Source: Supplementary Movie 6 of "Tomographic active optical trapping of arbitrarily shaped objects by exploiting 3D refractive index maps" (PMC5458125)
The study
The authors measure the 3D refractive index map of a particle or cell, then use a hologram to shape a 1,064 nm trapping laser into a 3D light pattern matching a target version of that map (the measured map after computed rotation, translation and/or folding). They test how the sample responds.

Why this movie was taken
It is an additional test on a single red blood cell from a healthy human donor, suspended in buffered saline with albumin between coverslips. There is no fluorescent label: the red object is a computer-rendered 3D surface of the cell's measured refractive index, obtained by optical diffraction tomography with 532 nm light. The trapping light itself is not displayed. Single view; x, y and z axes are drawn at lower left, with a "3D" label. Tomograms were acquired at 100 Hz, but the real time between movie frames is not stated. No clock or scale bar is seen in the frames supplied.

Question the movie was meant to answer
How do the orientation and outline of the cell change, if at all, as the trapping light pattern is updated?

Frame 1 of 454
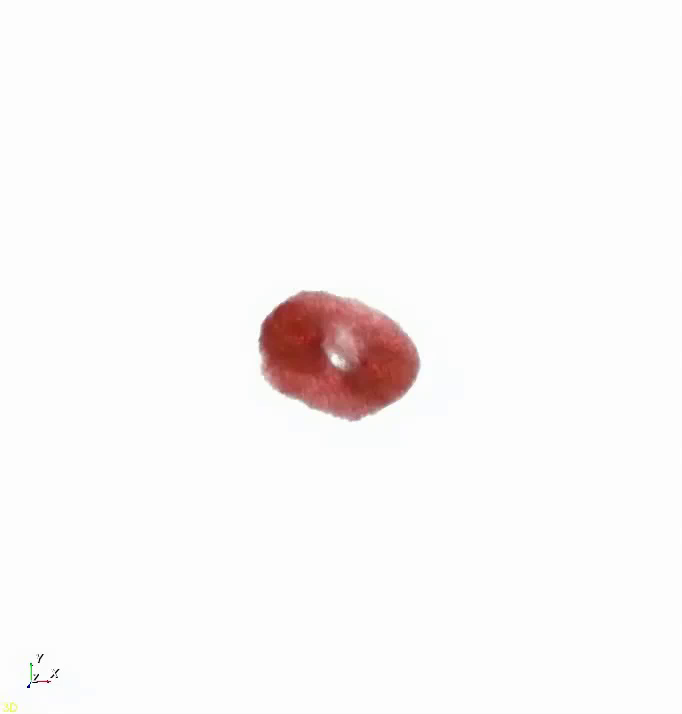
A mature human red blood cell is little more than a bag of concentrated hemoglobin, with no nucleus or organelles, so its refractive index map is essentially a map of where hemoglobin sits. The bag is a fluid lipid bilayer pinned to an elastic spectrin–actin network. It has more membrane than its volume needs, so the cell rests as a biconcave disc that bends and shears easily at nearly constant area, which in the body lets it squeeze through capillaries.

The experiment uses that softness. Hemoglobin-rich cytoplasm has a higher index than saline, so the cell is drawn toward bright light and should turn, or deform, to overlap the imposed 3D pattern. Any such motion would be a passive mechanical response, since this cell has no motor machinery for reorienting itself.

Here the cell still reads as a discocyte: a thick hemoglobin-rich rim surrounds a central dimple, seen largely face-on. The pale spot there probably marks the thin centre falling below the rendering threshold, not a real hole. The outline is oval and slightly angular, which could reflect an oblique view, mild deformation by the trap, or this cell's own shape; one frame cannot separate these. It serves as the baseline for orientation and outline.

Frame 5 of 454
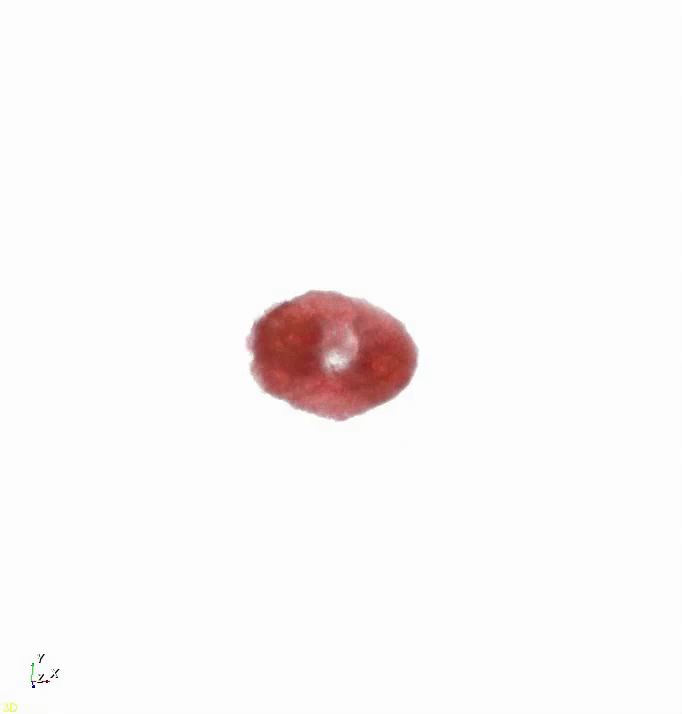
The red cell shows no clear mechanical response yet. Its outline broadens smoothly by several percent while its height stays nearly the same, and its dimple opens from a narrow, slanted pit into a rounder basin. This could look like stretching, but the drawn axes swing over the same frames, so the rendering viewpoint is turning, roughly about the vertical axis. Such a turn would widen a tilted disc without changing its height, just as seen here.

The thick hemoglobin-rich rim and thin centre persist, so the cell remains a discocyte, with no sign of folding or of hemoglobin being redistributed. This supports the earlier idea that an oblique view contributes to the oval outline, though the cell may still be mildly elongated by the trap or by nature. A small real rotation or shear could be hidden beneath the view change; showing one would need movement of the cell relative to its axes.

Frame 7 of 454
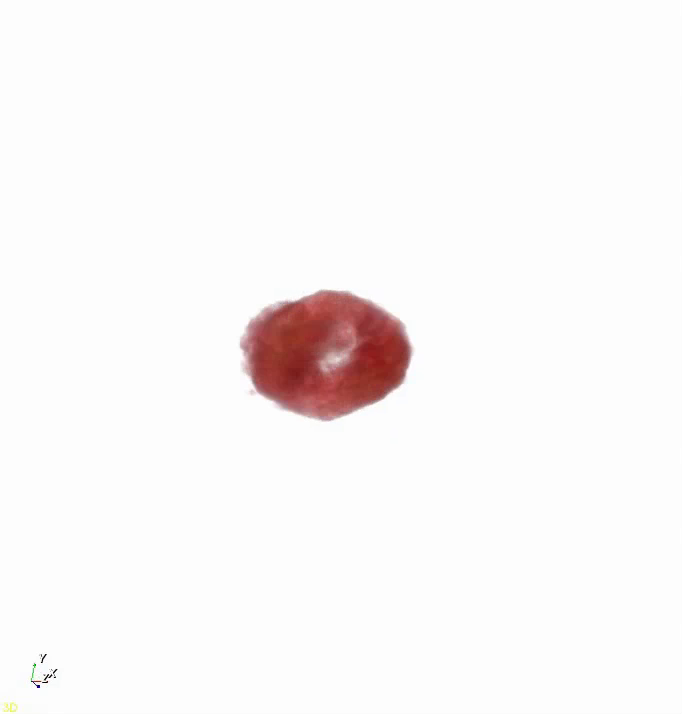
The red cell still shows no separable response to the trap: it keeps its overall dimensions and its biconcave layout while the rendering viewpoint goes on turning, as the drawn axes show. Its width has stopped growing and its height is unchanged. The dimple narrows to a slanted streak again, as expected if the view has passed the angle that looks most directly into it.

The upper and lower tips of the outline slide in opposite directions, making the cell look more symmetric. In-plane shear of the spectrin–actin network could do this, but so could parallax, if the disc is tilted so that its two tips lie at different depths. Parallax is simpler here because the axes swing at the same time, mostly late in the interval. The deeper, more even tone across the rim is probably a longer or differently lit path through the rendering, not more hemoglobin; and the tiny speck beside the rim is more likely threshold noise than a shed vesicle.

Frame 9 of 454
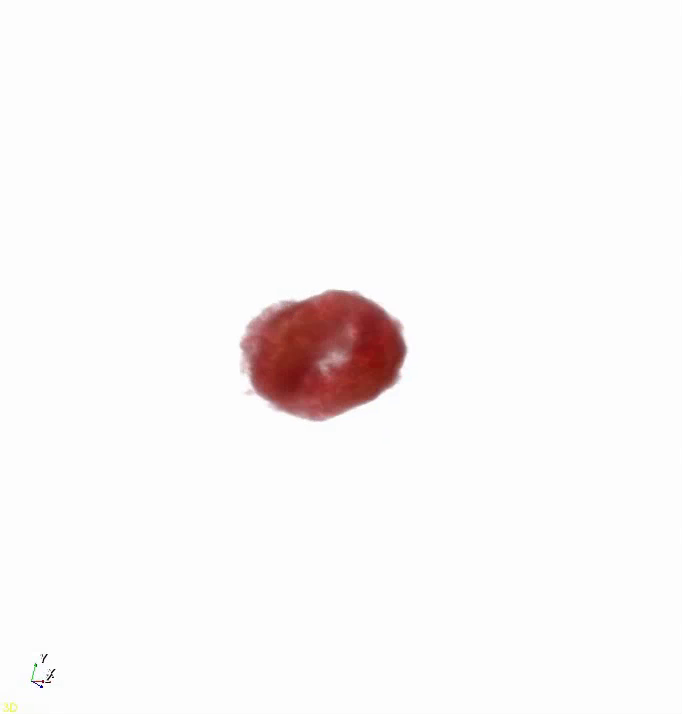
The red cell still gives no sign of yielding to the trap. Its width shrinks by about 3–4% while its height holds, reversing the earlier broadening as the drawn axes keep swinging. Because its membrane strongly resists area change, a real squeeze across the disc should make it longer or thicker elsewhere. The height shows no lengthening, although a change in depth would be hidden. A tilted, intact disc turning past its widest view explains this more simply.

The upper and lower tips keep sliding apart in opposite directions, past the symmetric outline, so the cell now leans the other way. This steady progression with the axes strengthens parallax over shear of the spectrin–actin network. The thin centre stays a slanted streak within the hemoglobin-rich rim, so the discocyte layout is intact. The speck beside the rim persists and shifts slightly with the view, so it is probably a fixed feature of the index map rather than momentary noise. The view may be circling a single, unchanging tomogram.

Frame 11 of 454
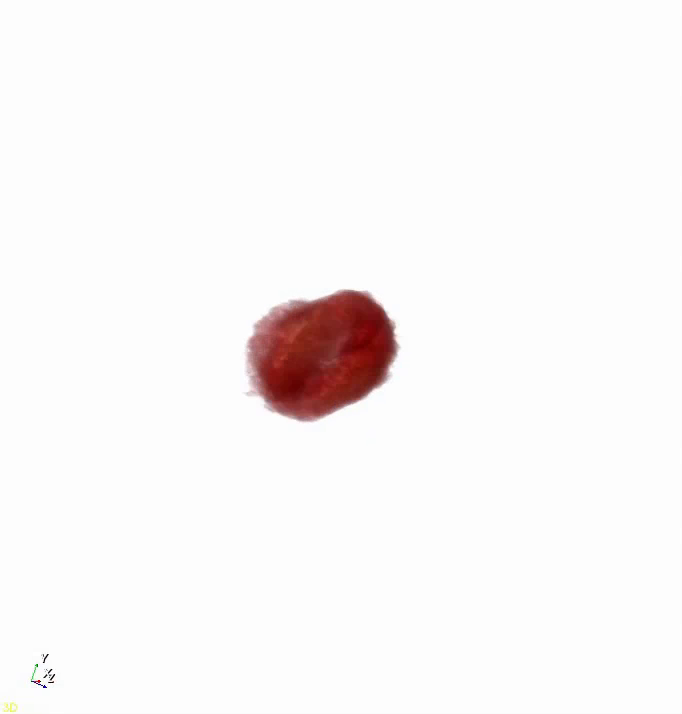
The red cell still behaves as an intact, passive disc seen more and more obliquely, with no separable response to the trap. Its width falls by about 8%, mostly in the later half of the interval, while its height holds and the drawn axes keep swinging: x foreshortens as z comes into view.

The pale centre almost disappears. Hemoglobin flowing inward as the cell rounded up could fill a dimple, but that would change the cell's overall shape. More simply, the oblique line of sight now crosses the thick rim before and behind the thin centre. A darker slanted groove still divides the rim, so the biconcave layout probably survives.

The flanks look more frayed and diffuse. In diffraction tomography, resolution is generally poorer along the optical axis, so this is probably axial blur coming into view, not membrane spiculation, and it may make the cell look thicker than it is. If the view nears edge-on, an unchanged discocyte should keep narrowing.

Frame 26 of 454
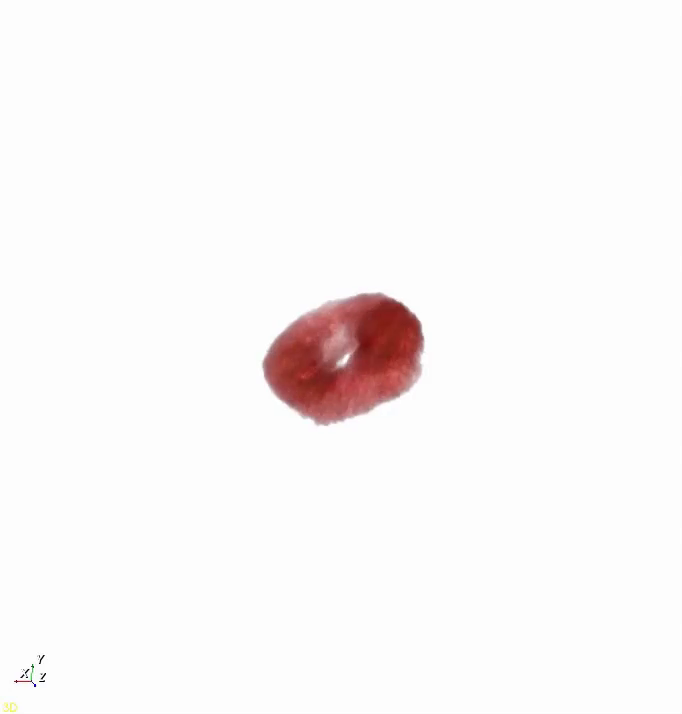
The red cell passes through edge-on and back out, behaving as one unchanged, tilted disc. As the drawn x axis swings through the line of sight, the cell closes from a broad oval to a slim lens about 0.4 times as thick as it is long near frame 18, then broadens again from its other side. Its length changes by only a few percent. This is the narrowing I predicted for an edge-on view; a cell being squeezed or rounding up would not close and reopen in step with the axes. The lens leans obliquely, so the disc is tilted to the viewer whenever it looks face-on, which by itself would make a round disc look oval.

By frame 26 x points the opposite way, and the outline is close to a mirror image of frame 1 (about 96% overlap), as expected of one object seen from opposite sides. The hemoglobin-poor centre reappears with a small gap through to the background, so it was masked at the oblique angle, not filled by inflowing hemoglobin. The gap is probably not a perforation, which would let hemoglobin leak out: poor axial resolution is known to leave vacant artefacts at the centre of red-cell tomograms [PMC8126562]. The frayed flanks become smoother, which supports axial blur over membrane spicules.

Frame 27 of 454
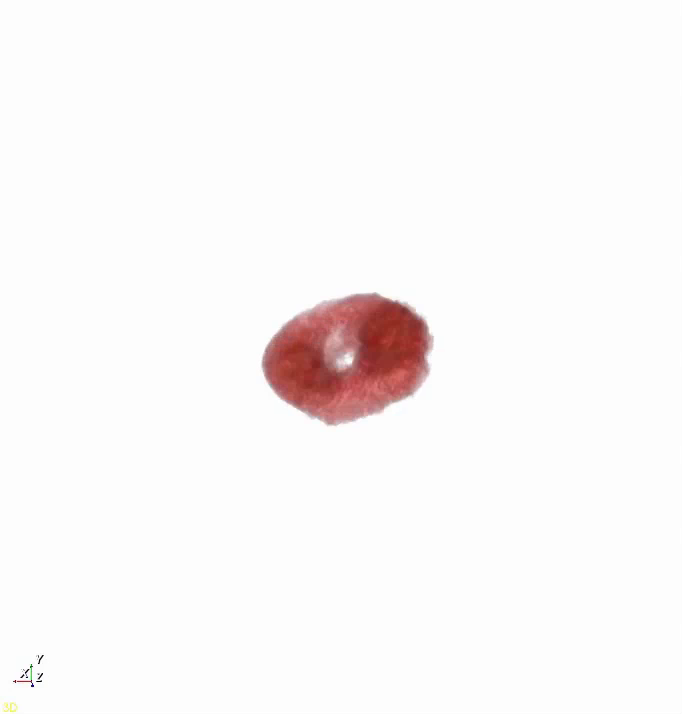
The red cell still shows no response that can be separated from the turning view. It looks about 5% wider, almost entirely by extension of one flank, while its height holds. Over the same step the drawn z axis swings until it points almost along the line of sight. A tilted disc turning toward a broader face would widen this way. Because the membrane resists area change, a stretch this large should narrow the cell somewhere, and none is visible, although thinning in depth would be hidden.

The dimple opens from a slit into a rounder basin, and a faint veil now covers part of the former gap. That fits a thin layer of hemoglobin near the rendering threshold and weakens the idea of a perforation. The small notch in the extending flank is probably surface noise. Since frame 26 already matched the mirrored frame 1, this widening repeats, seen from behind, the broadening and dimple opening that began the movie. A repeat in step with the view is what a rigid object gives, and not what a cell newly yielding to the trap would be likely to do.

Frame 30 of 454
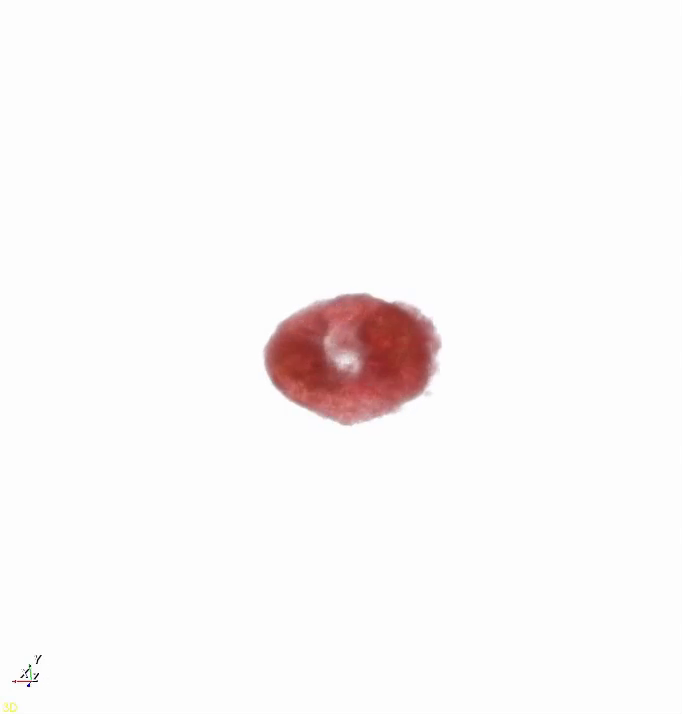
The red cell still shows no response to the trap that can be separated from the turning view. Its upper and lower tips slide in opposite directions, shifting relative to each other by a bit over a tenth of its width and turning a leaning oval into a nearly symmetric one. Width grows by only 2–4% and height holds. In-plane shear of the spectrin–actin network could do this, but the drawn z axis swings past the line of sight at the same time, so parallax across a tilted disc is again simpler.

The hemoglobin-rich rim still encloses a thin, veiled centre, so the cell remains a discocyte. A speck reappears beside one flank, as a fixed feature of the map would when the view uncovers it. That flank frays again although z is nearly along the line of sight, so axial blur alone, my earlier explanation, is insufficient; index noise near the rendering threshold probably contributes. The lean straightens as it did between frames 5 and 7, but reflected, so the mirror match seen at frame 26 is holding as the view moves on.

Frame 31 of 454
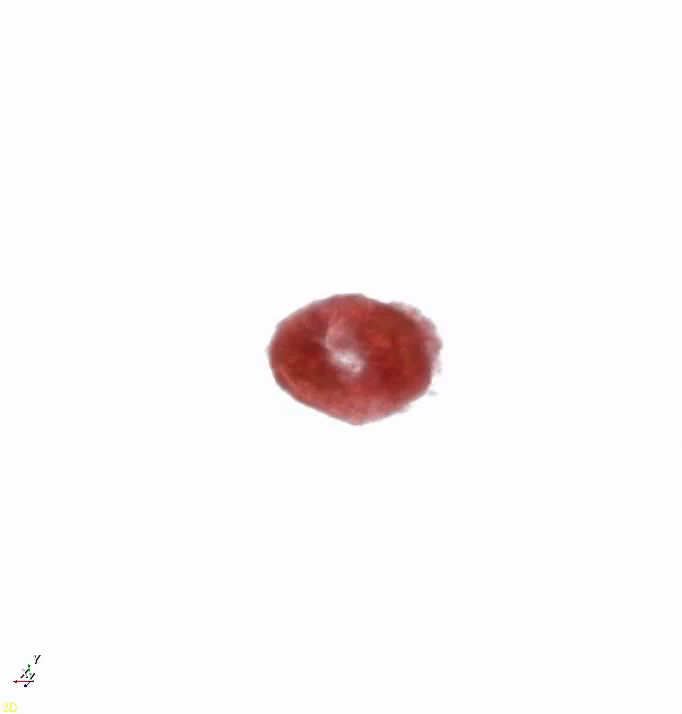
The red cell still shows no response to the trap that can be separated from the turning view. Its width stops growing and slips by only 1–2%, too little to count as squeezing, while its height holds. The lower tip slides further and the upper tip moves slightly the other way, so the two now nearly line up as the drawn z axis continues past the line of sight.

The open part of the dimple shrinks to a slanted streak, and the rim around it looks deeper and more even. Hemoglobin moving into the centre could do this, but an oblique path through the thick rim is simpler. The same combination of halted widening, aligned tips and a narrowed dimple appeared around frame 7, from the other side. That recurrence favours one unchanged discocyte being viewed around its circumference. If so, the cell should next appear narrower and lean the other way.

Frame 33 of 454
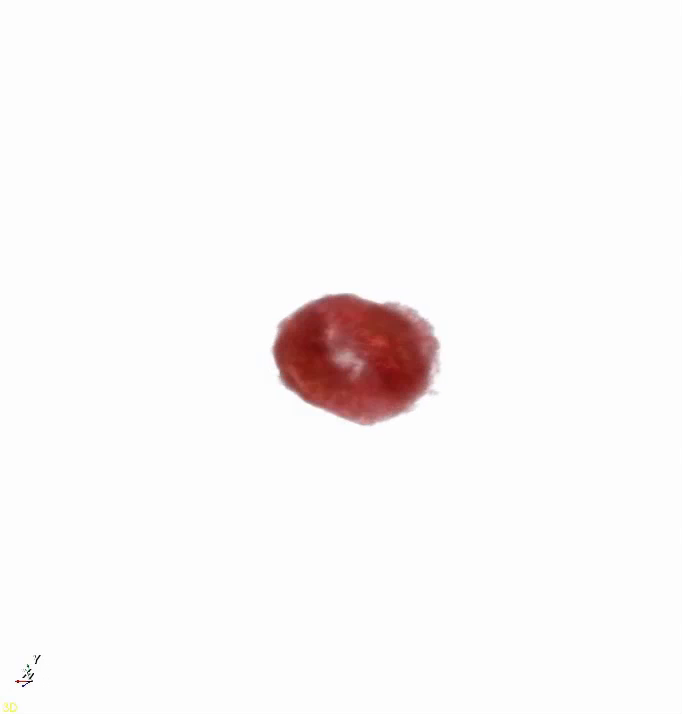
The red cell still shows no separable response to the trap, and it does what an unchanged, tilted disc should: it narrows by about 4–5% and leans the other way, as I predicted. Its height holds, and its upper and lower tips slide apart in opposite directions while the drawn x axis shortens slightly. A squeeze with shear of the spectrin–actin network could also narrow and skew the cell, but the nearly area-conserving membrane would then have to lengthen or deepen it. No lengthening is seen, though added depth would be hidden.

The hemoglobin-poor centre dims to a veiled patch as the flanking rim deepens, gradually over the interval. The oblique path through more of the thick rim probably explains this, as the dimple reopened after a similar masking earlier. The sequence resembles frames 7 to 9 from the opposite side, strengthening the case for one static discocyte. It does not test trapping, which needs change relative to the cell's own axes.

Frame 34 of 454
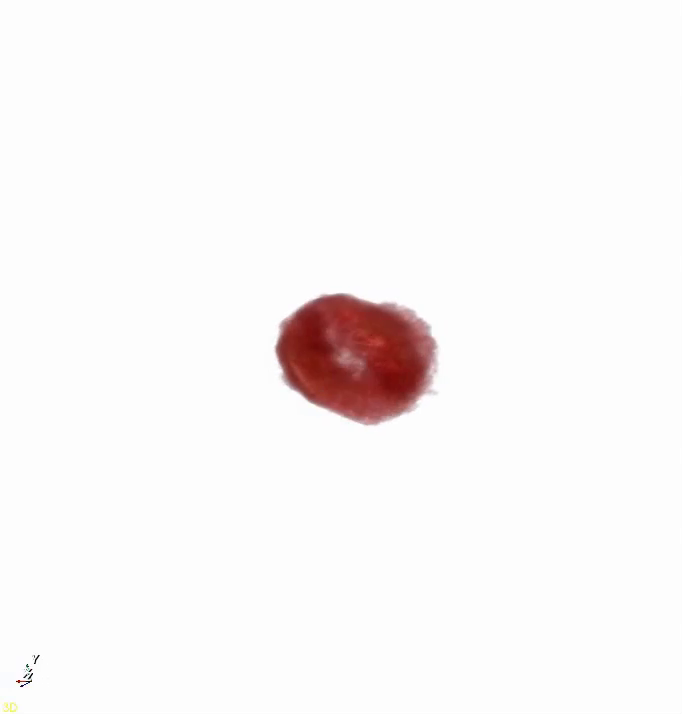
The red cell continues the same apparent narrowing and still shows no separable response to the trap. It loses about another 3% of its width in this single step, both flanks moving inward, while its height holds. The tips slide slightly further apart in opposite directions, so the lean deepens as the drawn x axis shortens a little.

The narrowing is, if anything, slightly faster than the 4–5% over the previous two frames. A rigid tilted disc would do this, since foreshortening speeds up as the view leaves its broadest face. An elastic spectrin–actin network pulled toward a fixed light pattern would more likely slow as it neared balance, although a moving pattern could keep driving it, so this is only weak support.

The thin centre dims further behind the hemoglobin-rich rim but stays in place, favouring masking over inflow. The cell remains a discocyte.

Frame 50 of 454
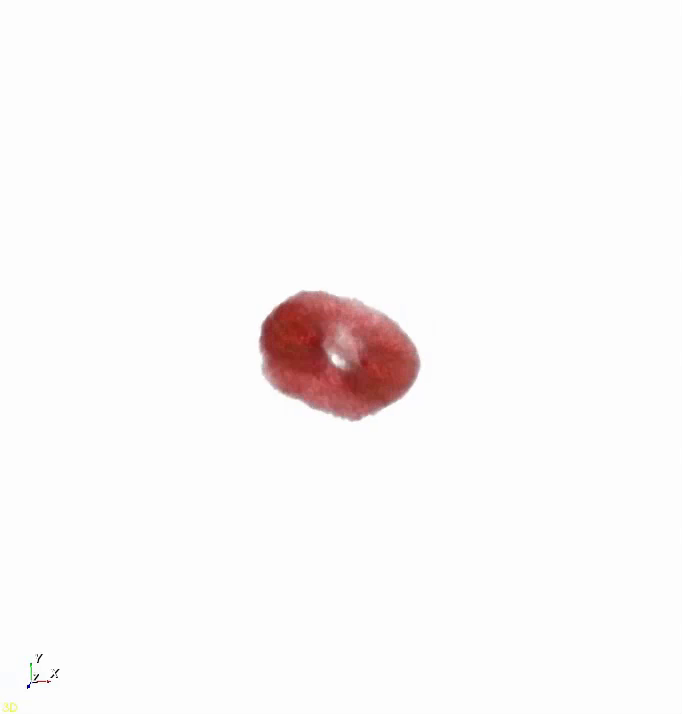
The red cell is seen edge-on a second time and then nearly face-on again, completing one full turn of the view with no response that can be pinned on the trap. Around frame 42 it narrows to the same slim lens as near frame 18, leaning the opposite way and again about 0.4 times as thick as it is long. It then reopens as the drawn x axis swings back to its starting direction. Its outline at frame 50 overlaps that of frame 1 by about 97% in the same position, so the first 50 frames are best read as one fixed tomogram turned through 360°. Neither the narrowing nor the sideways drift along the way was a deformation or movement of the cell.

The hemoglobin-poor centre opens again to a small bright gap, confirming that it was masked at frame 34, not filled. The rim looks paler above and below the dimple and deeper on the two flanks, as it did in frame 1. Uneven hemoglobin thickness in a tilted or mildly folded disc could cause this. The frayed flank and speck are hidden again because they belong to the side now turned away. If the axes now hold still, later changes would finally belong to the cell.

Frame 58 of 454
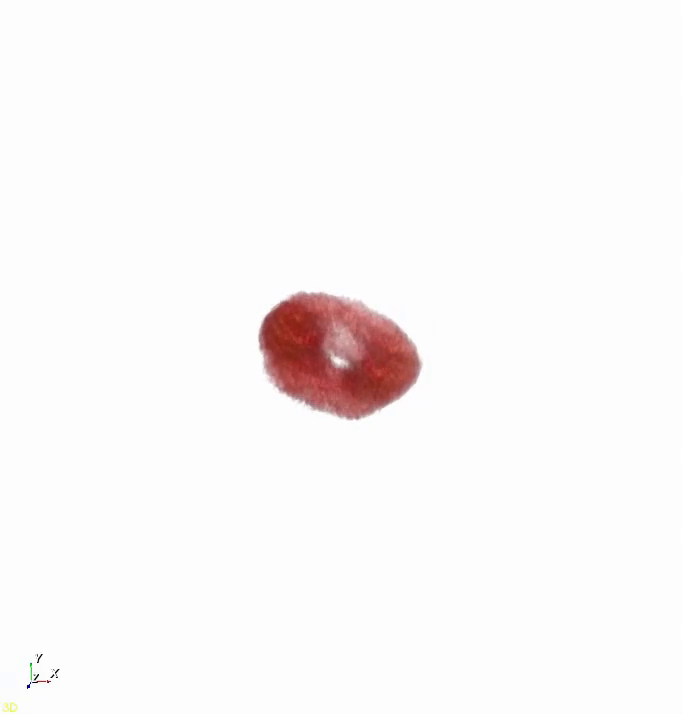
The red cell essentially holds its orientation and shape. Because the drawn axes now stay still, any change can be assigned to the cell or its measured index map rather than to a turning view. Its long axis keeps the same tilt, its outline still overlaps that of frame 50 by about 97%, and the hemoglobin-rich rim still encloses the dimple. The length stays within about 1%, while the short dimension falls by roughly 2%. That could be slight narrowing, the beginning of a tilt about the long axis, or rendering noise. A loss in one direction without a matching gain is no evidence that the trap is stretching a membrane that conserves its area.

The lower margin frays and a shallow indentation there softens, mostly early, when the display leaves the single turned tomogram, and the surface grain then keeps changing. Successive tomograms are therefore probably being shown, with noise near the rendering threshold roughening the thinner edge; thermal membrane flicker would probably be too small to see. The stable pose fits a cell held by an unchanged light pattern, but a cell simply at rest would look similar.

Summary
A red blood cell is a hemoglobin-filled bag whose fluid bilayer is tied to an elastic spectrin–actin network. It bends and shears easily but resists area change, so it should turn or deform passively to overlap a high-intensity light pattern. The movie alternates between turns of the view around one tomogram (frames 1–50, 121–170, 289–336 and 409–454, when the drawn axes move) and stretches with fixed axes, when changes belong to the cell. Real time is unknown.

In the first turn the cell is one unchanged, tilted discocyte. It closes to a slim lens twice (near frames 18 and 42), shows mirror-image outlines from opposite sides (frames 1 and 26, 9 and 33), and returns to its starting outline by frame 50. It barely changes until about frame 60.

It then tips about the horizontal x axis until seen edge-on: its height falls by about 40% between frames 58 and 90 while its length barely changes. Later, from about frame 226, the flat cell bends, and by frame 256 it is an L with roughly 100° between its arms. The third turn shows a bent sheet. From frame 337 the bent body changes shape and its long axis swings by about 80°. It ends as a shorter, frayed wedge.

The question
Both orientation and outline change, in separate episodes. The first response is mainly a rotation, about 50° judged from views along x before and after. The second is a fold, with the silhouette's length falling from about 157 to 139 units between frames 225 and 256. The third combines reorientation with further deformation. Abrupt steps at frames 75, 276 and 362 could be pattern updates or gaps between the tomograms shown.

The light pattern is not displayed, so the frames cannot show how closely the cell matched it. Tipping edge-on is also what a biconcave cell does in a simple single-beam trap [PMC9867239], so the rotation alone does not prove that the cell followed a shaped pattern. The sharp, held fold is stronger evidence of imposed deformation, since the cell has no motor machinery for folding itself.

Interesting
1. The cell looks oval in its first face-on view, but the edge-on views show the disc inclined by nearly 40° to that view. Tilt can therefore explain most of the oval: the disc's edge-on length (about 155 units) is close to its frontal length (about 161). I am fairly confident, although axial blur may lengthen the edge-on view. Measuring the principal axes in 3D with the trap off would test it.

2. Seen along x, the cell's extent across the disc is about 15% smaller after the first rotation (frame 135 against frame 16). The trap might be compressing the disc, or its thin edges might be lost along the poorly resolved optical axis, a known problem for red-cell tomograms [PMC8126562]. My confidence is low. Tomograms from several cell orientations, merged, would separate these.

3. The L-shaped fold persists over at least frames 256–278, then the arms blur and the last views show frayed streaks. The cell may be changing shape further under the light, or its index map may be degrading in this orientation; the streaks are not evidence of torn membrane. Releasing the trap should reveal elastic recovery to a discocyte, and chemically stiffened cells should fold less.

